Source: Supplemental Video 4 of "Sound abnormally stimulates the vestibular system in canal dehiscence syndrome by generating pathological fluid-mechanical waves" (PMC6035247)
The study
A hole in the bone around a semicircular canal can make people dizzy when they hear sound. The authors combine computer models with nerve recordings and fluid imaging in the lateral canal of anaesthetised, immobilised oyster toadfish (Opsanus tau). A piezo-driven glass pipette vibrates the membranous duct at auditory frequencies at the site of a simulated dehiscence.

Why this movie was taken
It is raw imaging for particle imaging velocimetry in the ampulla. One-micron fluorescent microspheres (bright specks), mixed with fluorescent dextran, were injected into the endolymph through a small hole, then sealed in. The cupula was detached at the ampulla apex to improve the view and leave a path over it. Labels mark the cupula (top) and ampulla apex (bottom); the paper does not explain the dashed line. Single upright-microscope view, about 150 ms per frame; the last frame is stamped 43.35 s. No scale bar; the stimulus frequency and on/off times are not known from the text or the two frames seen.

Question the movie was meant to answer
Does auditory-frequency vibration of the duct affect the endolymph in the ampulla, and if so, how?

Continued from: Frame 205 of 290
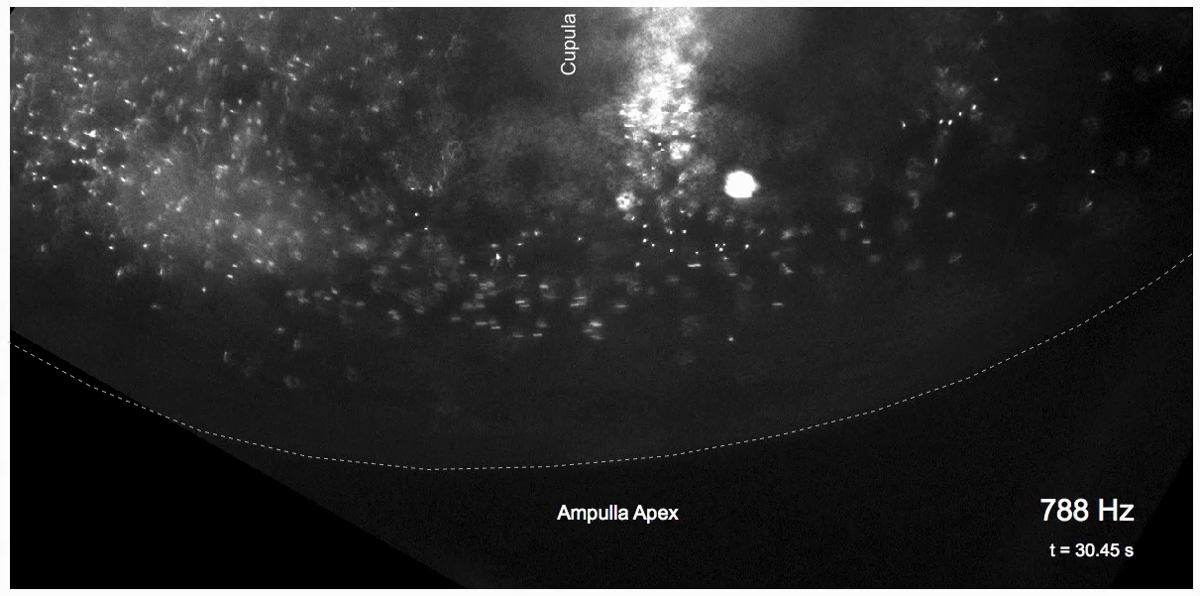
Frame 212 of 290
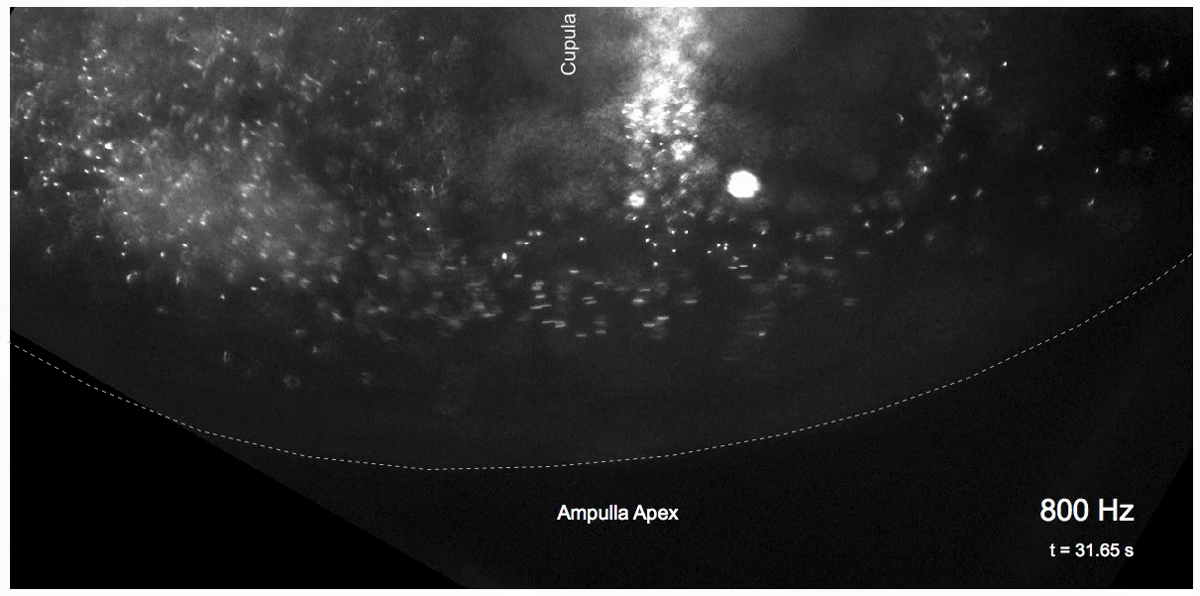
The endolymph keeps streaming over the cupula toward the sparse side, and after the step from 788 to 800 Hz, between 30.75 and 31.05 s, it gains a little speed, by roughly a tenth in the bead-rich pool. Mid-gap microspheres are still drawn out along the flow, while beads nearest the apical wall stay put. The effective pumping band may therefore reach from 777 to 800 Hz. A rise at the step is not what coasting on stored pressure would give, although about half a second at 800 Hz is still too short to show that the drive holds.

The circulation remains continuous across the ampulla: bead-rich fluid moves toward the gap, and fluid beyond the cupula moves away from the apex. The compact beads off the cupula's tip creep slightly with the stream, in step with the main cupular mass and the large bright cluster. The gel that probably holds them is therefore yielding with the rest of the cupula, whose slow deflection toward the sparse side continues.

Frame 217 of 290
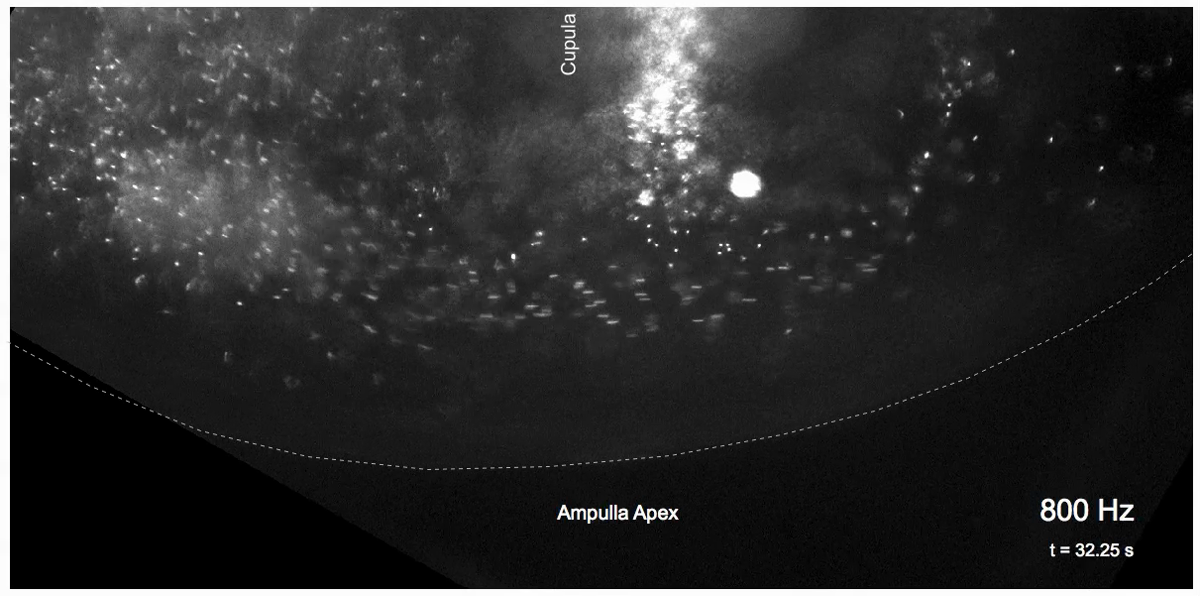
The endolymph is still being pumped toward the sparse side more than a second after the step to 800 Hz. The earlier current had stopped about that long after the step to 755 Hz, so stored elastic pressure alone is now a less likely explanation, and 800 Hz probably belongs to the same effective band as 777 and 788 Hz. Mid-gap microspheres remain drawn out along the flow, with no clear shortening that would signal decay.

The current also reaches fluid well away from the gap. Beads deep in the bead-rich pool move together toward the cupula and apex, while those on the far side climb away from the apex, so the drive is moving fluid through the ampulla rather than only stirring it around the cupula's tip. Beads nearest the wall stay put.

The near-edge cluster on the bead-rich side is carried forward toward the cupula's tip. The large bright cluster and the main cupular mass keep drifting slowly together, so the cupula is now deflected by about a quarter of its bright core's width. The open gap probably relieves much of the pressure that would bend it further.

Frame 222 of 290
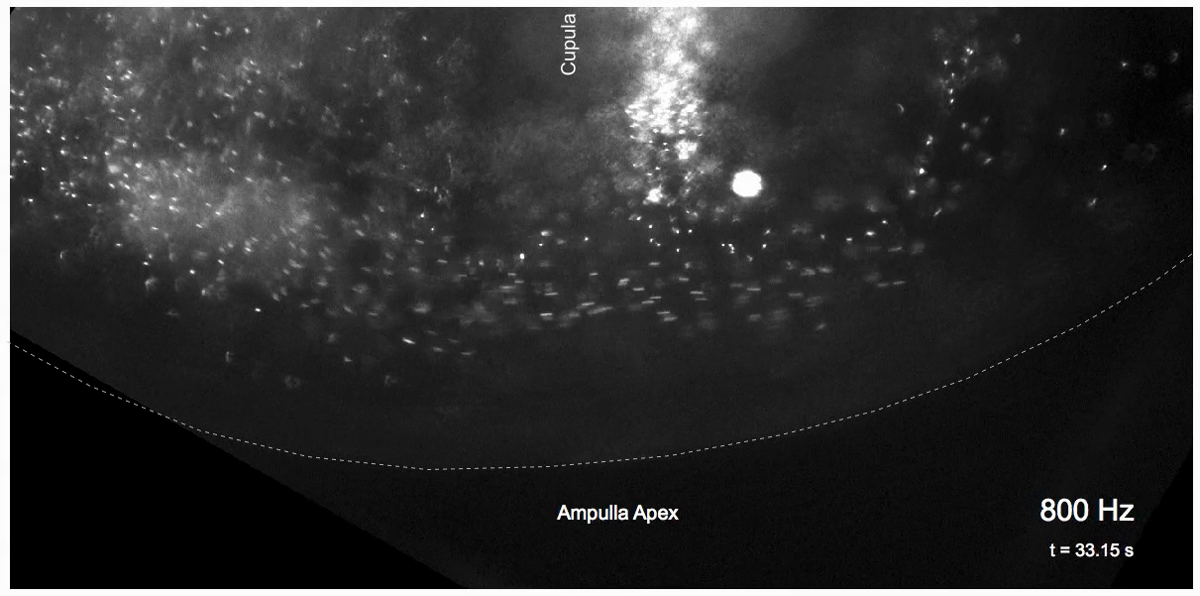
The endolymph keeps being pumped toward the sparse side at an almost constant rate, rising only slightly, now about two seconds after the step to 800 Hz. The earlier current had already reversed by this stage of the 755 Hz step, so 800 Hz is probably sustaining the flow rather than leaving it to coast on stored pressure.

The fluid speeds up on its way through the ampulla and then slows again. Microspheres at the apical fringe of the bead-rich pool advance in even steps toward the gap, mid-gap beads travel roughly twice as far, and beads well beyond the cupula slow as they leave the apex. That is what a volume of fluid pushed through a constriction should do, while viscosity holds the beads nearest the wall.

The near-edge cluster advances several times faster than the compact beads off the cupula's tip, so slow near-surface fluid is probably carrying it, and it is now closing on the tip. The compact beads, the large bright cluster and the main cupular mass move together at one slow pace, as parts of a gel that is still bending slightly farther.

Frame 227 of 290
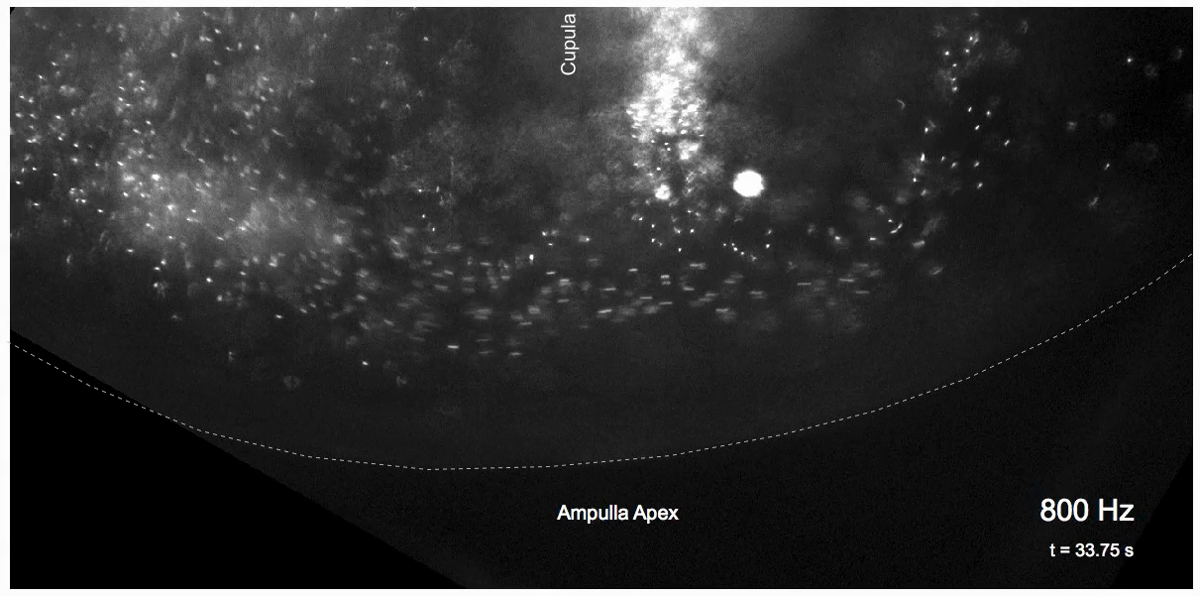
The endolymph is still being pumped toward the sparse side, nearly three seconds after the step to 800 Hz. By then the earlier current had turned back under 755 Hz, so 800 Hz is now better supported as a driving frequency.

The bead-rich pool itself is being carried downstream. Its diffuse haze, probably dextran plus out-of-focus beads, pushes its leading end toward the gap in even steps, and microspheres within and around it move the same way. If the haze is largely dissolved dextran, its travel with the beads means the fluid is moving, not just particles pushed individually by the vibration. The flow also shears the pool: its wall-side beads advance less than its leading end, and the outermost beads hardly move, as viscous drag predicts.

Mid-gap beads remain streaked and keep their lead. The near-edge cluster has been carried most of the way to the cupula's bright tip. The main cupular mass and the large bright cluster continue their slow shared drift, now adding up to nearly a third of the bright core's width. So this cupula is measurably deflected, though far less than the fluid has travelled.

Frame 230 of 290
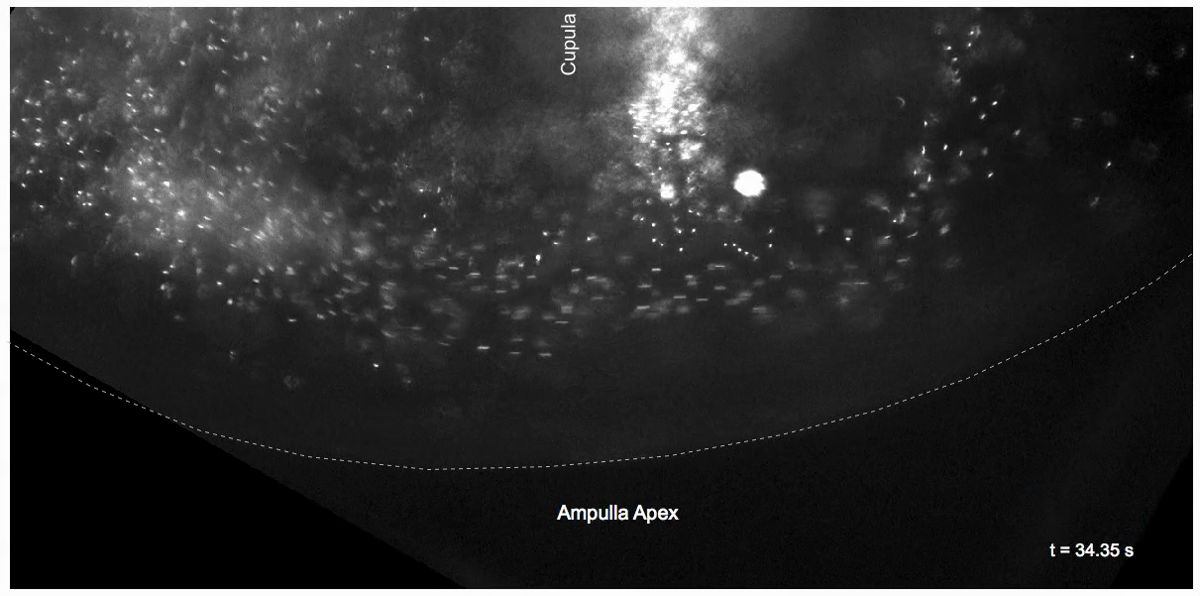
The drive has probably just been switched off, because the 800 Hz label disappears at about 34.05 s, but the endolymph has not yet stopped. Over the next fraction of a second, microspheres in and just beyond the gap keep advancing toward the sparse side in steps close to those before. They remain streaked along the flow, and beads near the apical wall still lag. The current is therefore not locked cycle by cycle to the vibration.

Inertia alone should be damped by viscosity within some tenths of a second in a channel this narrow. Pressure stored in stretched membranous walls, discharging through the gap, could carry the flow longer. Label timing may also be slightly off, and a slow leak would look the same so soon after the end.

This opens the test earlier notes lacked: driven pumping should now fade or recoil, whereas a leak should continue. The main cupular mass shows no visible recoil yet.

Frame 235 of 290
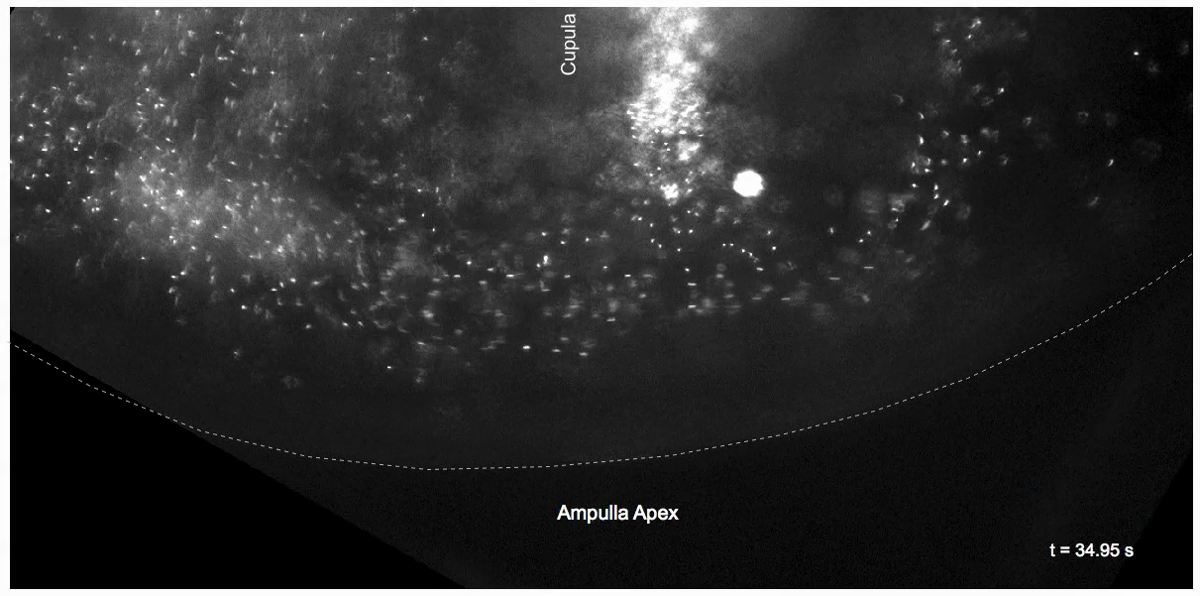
The endolymph is now losing speed, as a current should once its drive is gone. Mid-gap microspheres still advance toward the sparse side until 34.95 s, but their last steps are visibly shorter than the first, and their streaks contract toward compact points. The bead-rich pool slows with them, losing about half its speed within a second of the probable switch-off, so the whole stream is fading, not just the part in the gap.

This prompt decline weakens the leak explanation and fits vibration having sustained the flow at 800 Hz. It resembles the loss of the current at 755 Hz. The fading remnant is probably pressure stored in stretched membranous walls and cupula, discharging against viscous drag, since fluid inertia alone should die away sooner.

The cupula has begun to recoil: the large bright cluster, the compact beads off the tip and the main cupular mass, which had all been drifting forward, now edge back together by a very small amount. The near-edge cluster does not follow; it is still carried forward by the remaining stream and has reached the cupula's bright tip. Whether the fluid stops or reverses is still open.

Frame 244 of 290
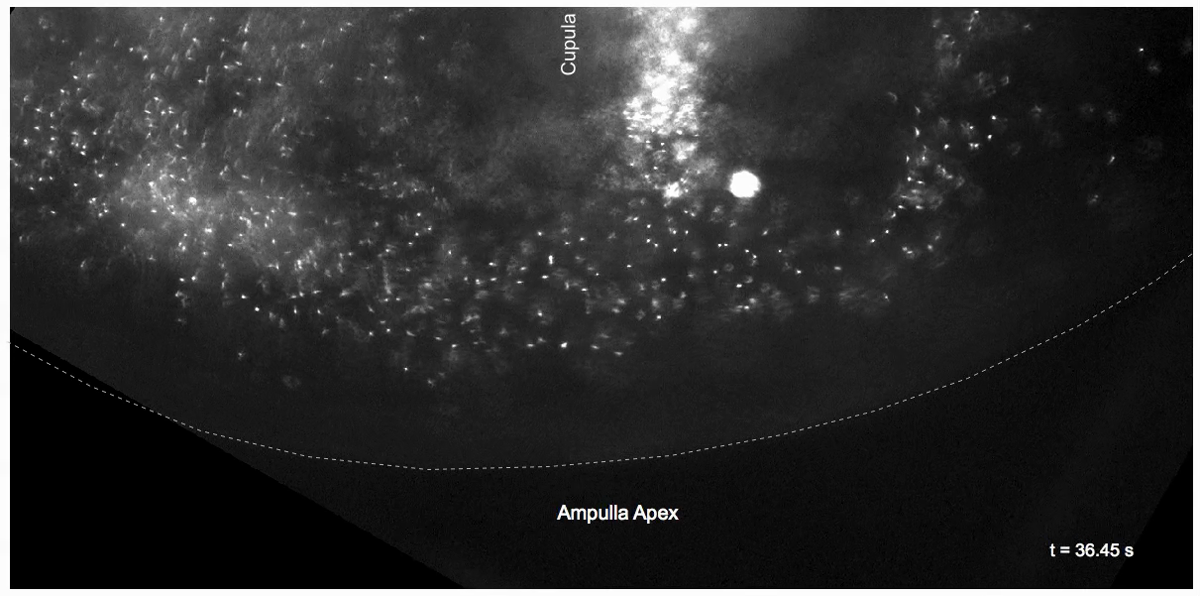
The endolymph keeps coasting toward the sparse side about 2.4 s after the probable switch-off, but it is still losing speed. A tracked microsphere near the apical edge of the stream advances in shrinking steps, those closer to the cupula have almost stalled, and most streaks have contracted to points. Such a gradual, unreversed decay is much too slow for fluid inertia and probably reflects stored pressure draining through the gap. A weak leak could still underlie what remains.

The cupula is relaxing. The large bright cluster, the compact beads off the tip and the main cupular mass move back together toward the bead-rich side while mid-gap fluid still runs forward. Fluid drag could not carry beads against the nearby stream, so those beads are probably held in clear gel that sustained pumping had bent. The brightest spot at the tip is now the cluster carried there by the stream, and it barely moves, so it is not a marker of recoil. Recoil would push fluid forward around the tip, but it looks too small to sustain the whole current.

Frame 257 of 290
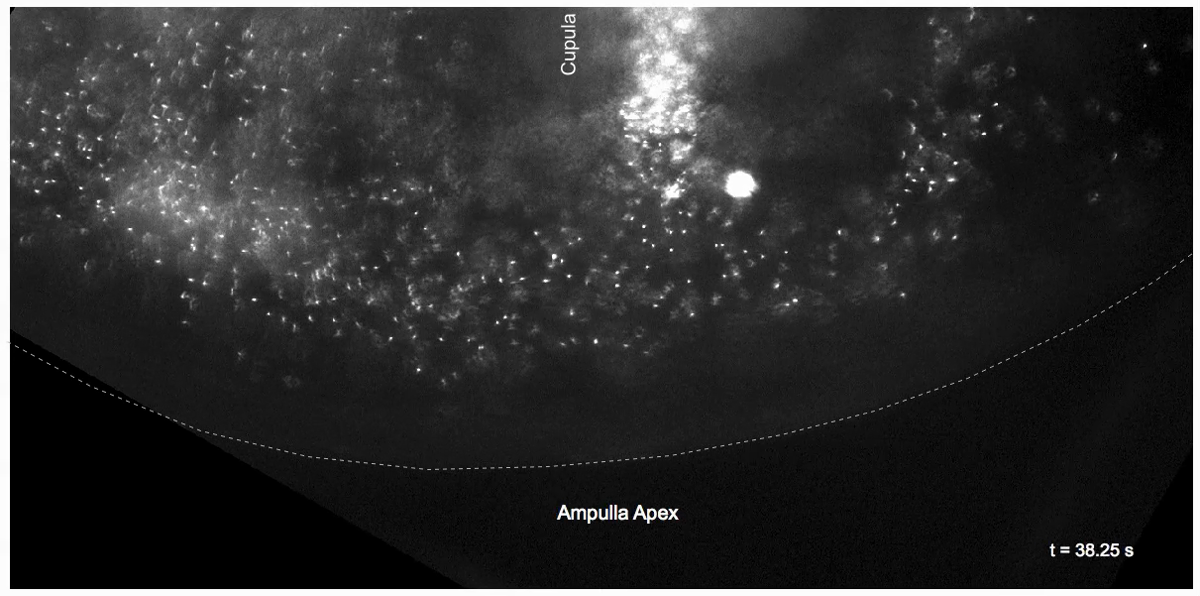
The cupula keeps relaxing, while the endolymph still coasts toward the sparse side about four seconds after the probable switch-off. The large bright cluster, the compact beads off the tip and the main cupular mass creep back together by similar small amounts, and the cupula has now undone roughly two fifths of the deflection it had when the drive stopped. The cluster carried onto the tip hardly moves, probably because it is only lodged there or lies at another depth. The shared return of the other parts shows that sustained pumping had bent the gel and that the gel is elastic.

Fluid farther from the cupula keeps its forward direction: a microsphere near the apical edge of the stream advances in steps that shrink to a little over half their initial length, while beads nearest the wall stay put. A recoiling cupula would displace fluid forward through the gap, and draining wall pressure probably adds to it. The last steps are nearly equal, so a weak underlying leak remains possible.

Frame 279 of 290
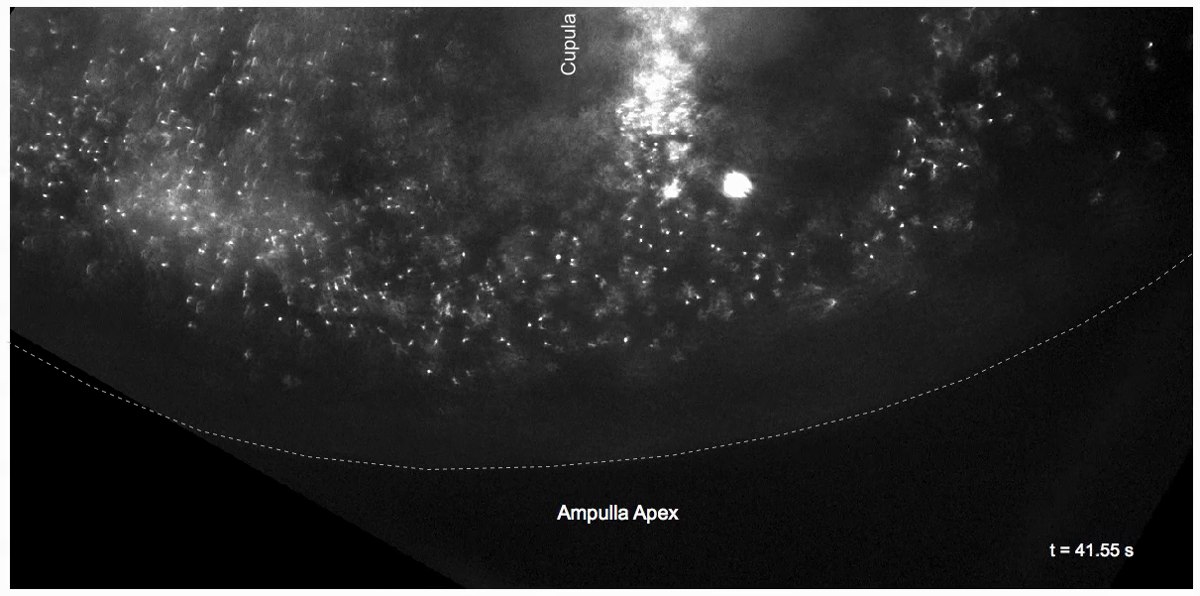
The endolymph still has not come to rest about 7.5 s after the probable switch-off. The stream is now a weak forward creep that fades slowly rather than reversing. A microsphere near its apical edge travels visibly farther in the first second than in the last, though some neighbours slow only slightly. In the opening quiet second, a current even this weak should have shown, so a leak present from the start is unlikely; one that developed later is not excluded.

The cupula keeps recoiling: the large bright cluster, the compact beads off the tip and the main cupular mass edge back toward the bead-rich side against the stream, more slowly than before, while the cluster lodged at the tip barely moves. Recoil forces some fluid forward around the tip, but beads along the wall-side fringe of the bead-rich pool also creep forward, so some through-flow probably remains, perhaps from slowly draining wall pressure. In other work, the cupula is likewise expected to return slowly by its own elasticity once sound-driven streaming stops (PMC10294846), so a sound-evoked deflection could outlast the sound.

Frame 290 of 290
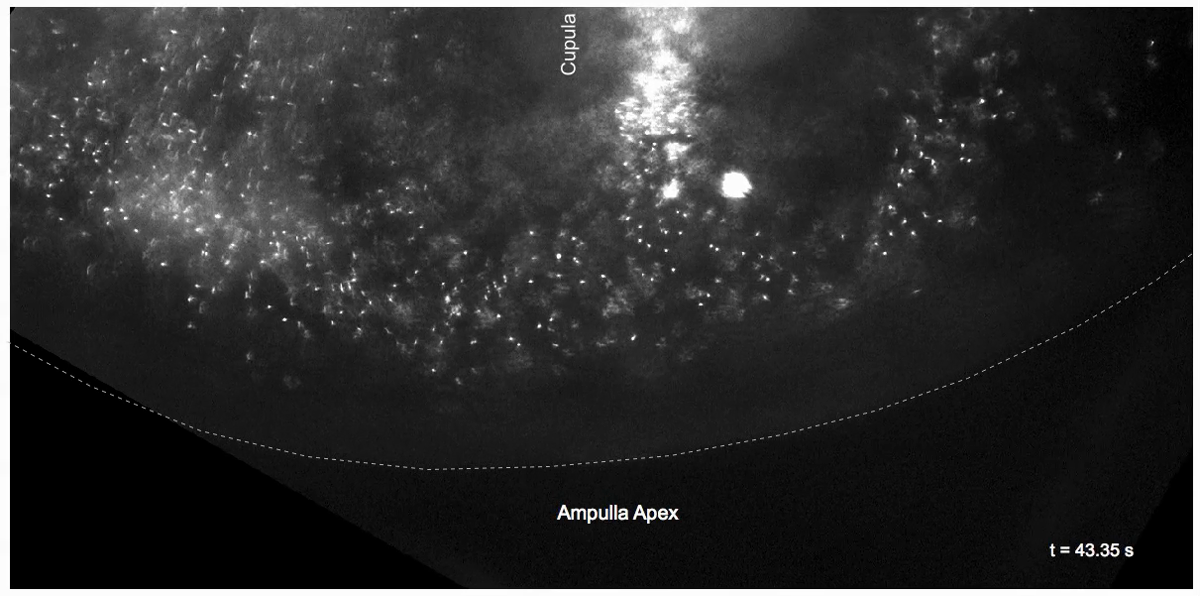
The endolymph is still creeping toward the sparse side as the movie ends, about 9 s after the probable switch-off, at under a tenth of its speed at the end of 800 Hz. A microsphere near the apical edge of the stream advances in small, nearly even steps, and beads along the wall-side fringe of the bead-rich pool edge the same way. The cupula has not quite finished recoiling: the large bright cluster, the compact beads and the main cupular mass still shift back very slightly, and somewhat more than half of the deflection has been undone. Recoil therefore can still account for part of this residual creep, with slow relaxation of stretched walls probably adding to it. A weak leak that developed after the quiet baseline remains possible.

Leak or not, the main current started, reversed and restarted as the drive frequency changed, then faded after the drive ended. Auditory vibration of the duct therefore probably pumps endolymph with a frequency-dependent net direction. In an intact ampulla, that push would probably hold the cupula bent and be read as rotation; this movie does not show the nerve response.

